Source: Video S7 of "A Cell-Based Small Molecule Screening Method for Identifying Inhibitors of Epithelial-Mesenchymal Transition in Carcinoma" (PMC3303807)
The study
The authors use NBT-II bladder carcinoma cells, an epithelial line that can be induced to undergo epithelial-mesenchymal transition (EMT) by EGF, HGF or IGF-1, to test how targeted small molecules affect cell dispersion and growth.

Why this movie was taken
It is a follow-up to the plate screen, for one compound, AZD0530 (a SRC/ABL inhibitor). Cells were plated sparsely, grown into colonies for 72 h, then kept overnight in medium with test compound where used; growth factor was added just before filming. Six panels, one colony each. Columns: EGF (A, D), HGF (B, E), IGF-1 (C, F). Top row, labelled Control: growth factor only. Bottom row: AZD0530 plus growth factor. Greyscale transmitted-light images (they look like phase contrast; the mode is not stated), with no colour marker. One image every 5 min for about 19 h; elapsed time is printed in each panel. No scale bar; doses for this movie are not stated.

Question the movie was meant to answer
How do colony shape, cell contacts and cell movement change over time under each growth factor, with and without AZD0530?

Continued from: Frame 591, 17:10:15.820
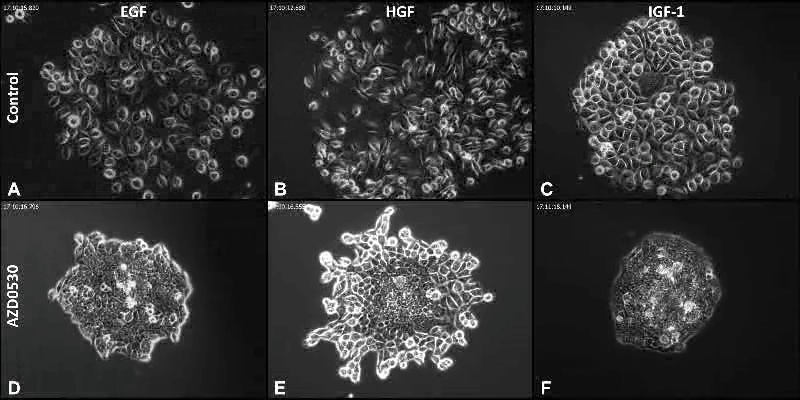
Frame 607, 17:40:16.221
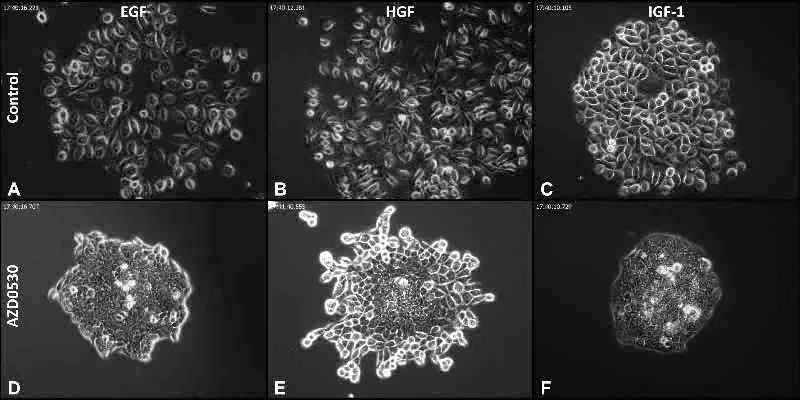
HGF-treated cells spread their crowding out. The crowded flank thins, and elongated or short cells from the surrounding colony enter much of the nearly bare upper-left interior. Meanwhile, rounded cells pack along the lower margin into a dense patch by about 17:35. Local contact and alignment probably steer these shifts, since nothing suggests stable direction. EGF-treated cells thin their centre again, opening irregular lanes between loose groups. Only one of the two outliers beyond the upper flank remains in view; it drifts slowly back toward the colony, so its separation may still reverse.

Under IGF-1, many rounded cells flatten into broader polygons, consistent with renewed spreading against retained junctions, while the enclosed gap flattens without clearly closing. A bright cluster of cells forms at the upper flank, from division or crowding.

AZD0530-treated outlines hold. Under HGF, a core cell brightens into an apparent pair by about 17:35 and then dims, probably mitosis. A marginal cell rounds up in the IGF-1 colony, whose interior bright clusters persist.

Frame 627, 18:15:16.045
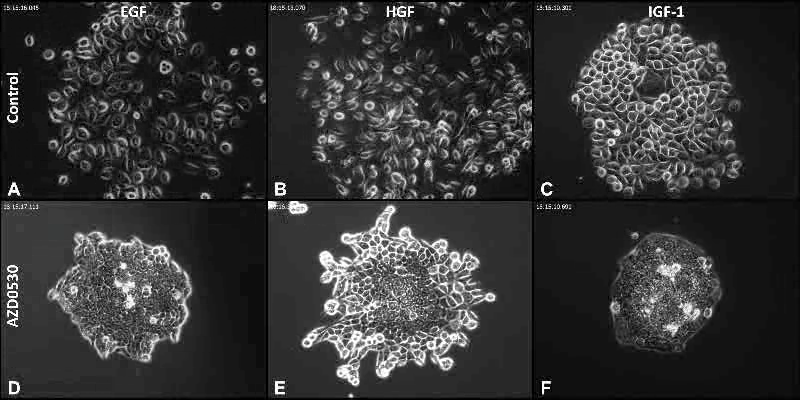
HGF-treated cells undo their latest crowding: the dense patch of rounded cells on the lower margin opens within about 15 minutes, and cells spread back through the lower interior. Slender cells then converge around the central bright clump as the upper interior thins, so alignment remains local and short-lived. Under EGF, the drifting outlier reaches the upper-flank cells by about 18:00 and carries on along them, while a neighbouring flank cell moves outward in its place, so return and emigration run side by side. A central cell stays rounded for about 20 minutes, then looks three-lobed, possibly a multipolar mitosis, known in carcinoma cells, or overlapping neighbours. IGF-1-treated cells disperse their upper-flank cluster by 17:50, while polygonal contacts and the enclosed gap persist.

AZD0530-treated outlines hold. Under HGF, a rounded core cell becomes a pair by about 17:50 and flattens within 15 minutes, again suggesting division without release. Cells round up on opposite margins of the IGF-1 colony but stay attached, and its interior bright clusters persist.

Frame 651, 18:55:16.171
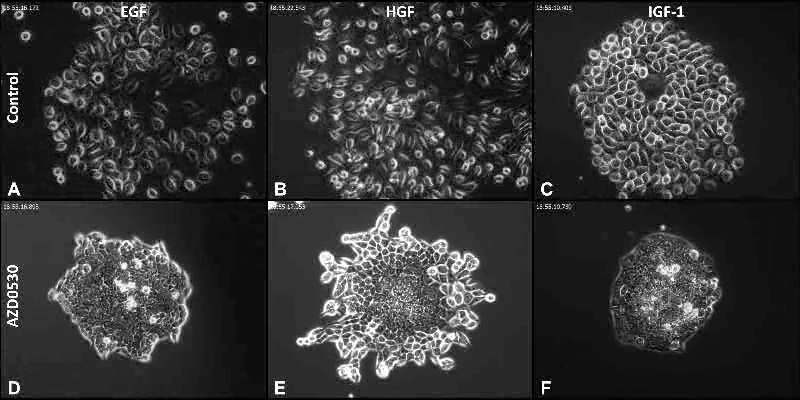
EGF-treated cells empty one side of the colony's interior, leaving a broad sparse zone as neighbours crowd around it. Beyond the upper flank, a second rounded cell joins the outlier by about 18:30 and both then move farther out, favouring continued emigration. The three-lobed cell is lost among its neighbours by about 18:30 without resolvable daughters, so multipolar division remains unproven. HGF-treated cells pile up around the central bright clump, with slender cells aligned below, while the crowded lower flank loosens and a sparse band opens above it: redistribution again. IGF-1-treated cells fill the marginal notches, rounding the outline, but the enclosed gap keeps its size, so the margin spreads against surviving contacts without sealing the interior.

AZD0530-treated outlines still hold. Under HGF, the tip of one lower protrusion becomes two beaded cells and lengthens slightly but stays attached, through division or crawling, and rounded core cells flatten. In the IGF-1 colony, one marginal cell flattens back. A small bright body beside it drifts away, more likely a shed cell or debris than an EMT-like emigrant.

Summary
NBT-II colonies balance cell-cell adhesion against growth-factor-driven crawling. EGF, HGF and IGF-1 are known to act through receptor tyrosine kinases, with SRC among their downstream effectors. At 00:00 all six colonies are cohesive, and those under AZD0530 have the most compact interiors. EGF loosens the control colony's rim by 02:25 and its centre by 06:20, and doubles its area by about 09:00. Small groups separate and often return, single cells escape from about 14:15, and widely spaced cells fill the field by 18:55. HGF spreads its control more slowly at first (about a fifth by 04:35, two-fifths by 06:20), then drives repeated streaming, thinning and refilling until the colony outgrows the field. IGF-1 loosens cells by 04:35, but many flatten back into joined polygons. The colony slightly more than doubles in area; its enclosed gap nearly closes by 15:30, then reopens.

Under AZD0530, the EGF and IGF-1 colonies gain only about a quarter and a fifth in area. The HGF colony doubles, mostly by 09:35 and as fast as its control until then, as radial chains extend but stay anchored. Apparent divisions continue, so the cells are not simply inert.

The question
The movie answers partly. Between 00:00 and 18:55, EGF and HGF turn control colonies into loose, mobile populations; IGF-1 produces a wider, rounder colony that largely keeps its contacts. AZD0530 colonies stay compact under IGF-1 and EGF. Under HGF, cells still elongate, protrude and spread the colony (02:25 to 09:35, with little further advance) but seldom detach, so AZD0530 suppresses detachment more than spreading. Contacts are judged from shape alone, and EMT markers are absent. With one colony per condition, different starting morphologies, cropped HGF and EGF colonies, an IGF-1 control recording that also appears in another video of the study, and no drug-only control, the comparison cannot establish effect size or mechanism.

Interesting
1. HGF-treated cells under AZD0530 form anchored chains and double the colony's area while the compact core shrinks. MET may drive crawling without SRC/ABL while junctions persist; in T24 bladder carcinoma aggregates, AZD0530 likewise did not block HGF-induced dispersal [PMC4742198]. I am confident of the pattern, not the mechanism. Image E-cadherin and actin, measure phospho-SRC, and add a MET inhibitor or a drug dose series.

2. EGF- and HGF-treated control cells repeatedly empty and refill colony interiors, and emigrants sometimes rejoin. Contact guidance with reversible adhesion could produce this, rather than one-way EMT. Redistribution is clear; rejunctioning is inferred. Track labelled nuclei alongside fluorescent E-cadherin, then block cadherin binding.

3. The two AZD0530 colonies that barely spread both accumulate long-lived bright clusters in their cores: under IGF-1 one spot lasts from about 02:00 to the end and clusters multiply after 10:45; under EGF one core spot lasts from about 11:10 and clusters grow after 14:00. The spreading HGF colony under drug does not. Crowding, known to extrude live cells from other epithelia [PMC12571905], may act on sheets that divide but cannot spread; death or slow mitosis are alternatives. Persistence is clear, identity is not. Combine a histone reporter with a caspase-3/7 dye and confocal z-stacks, including a drug-only control.

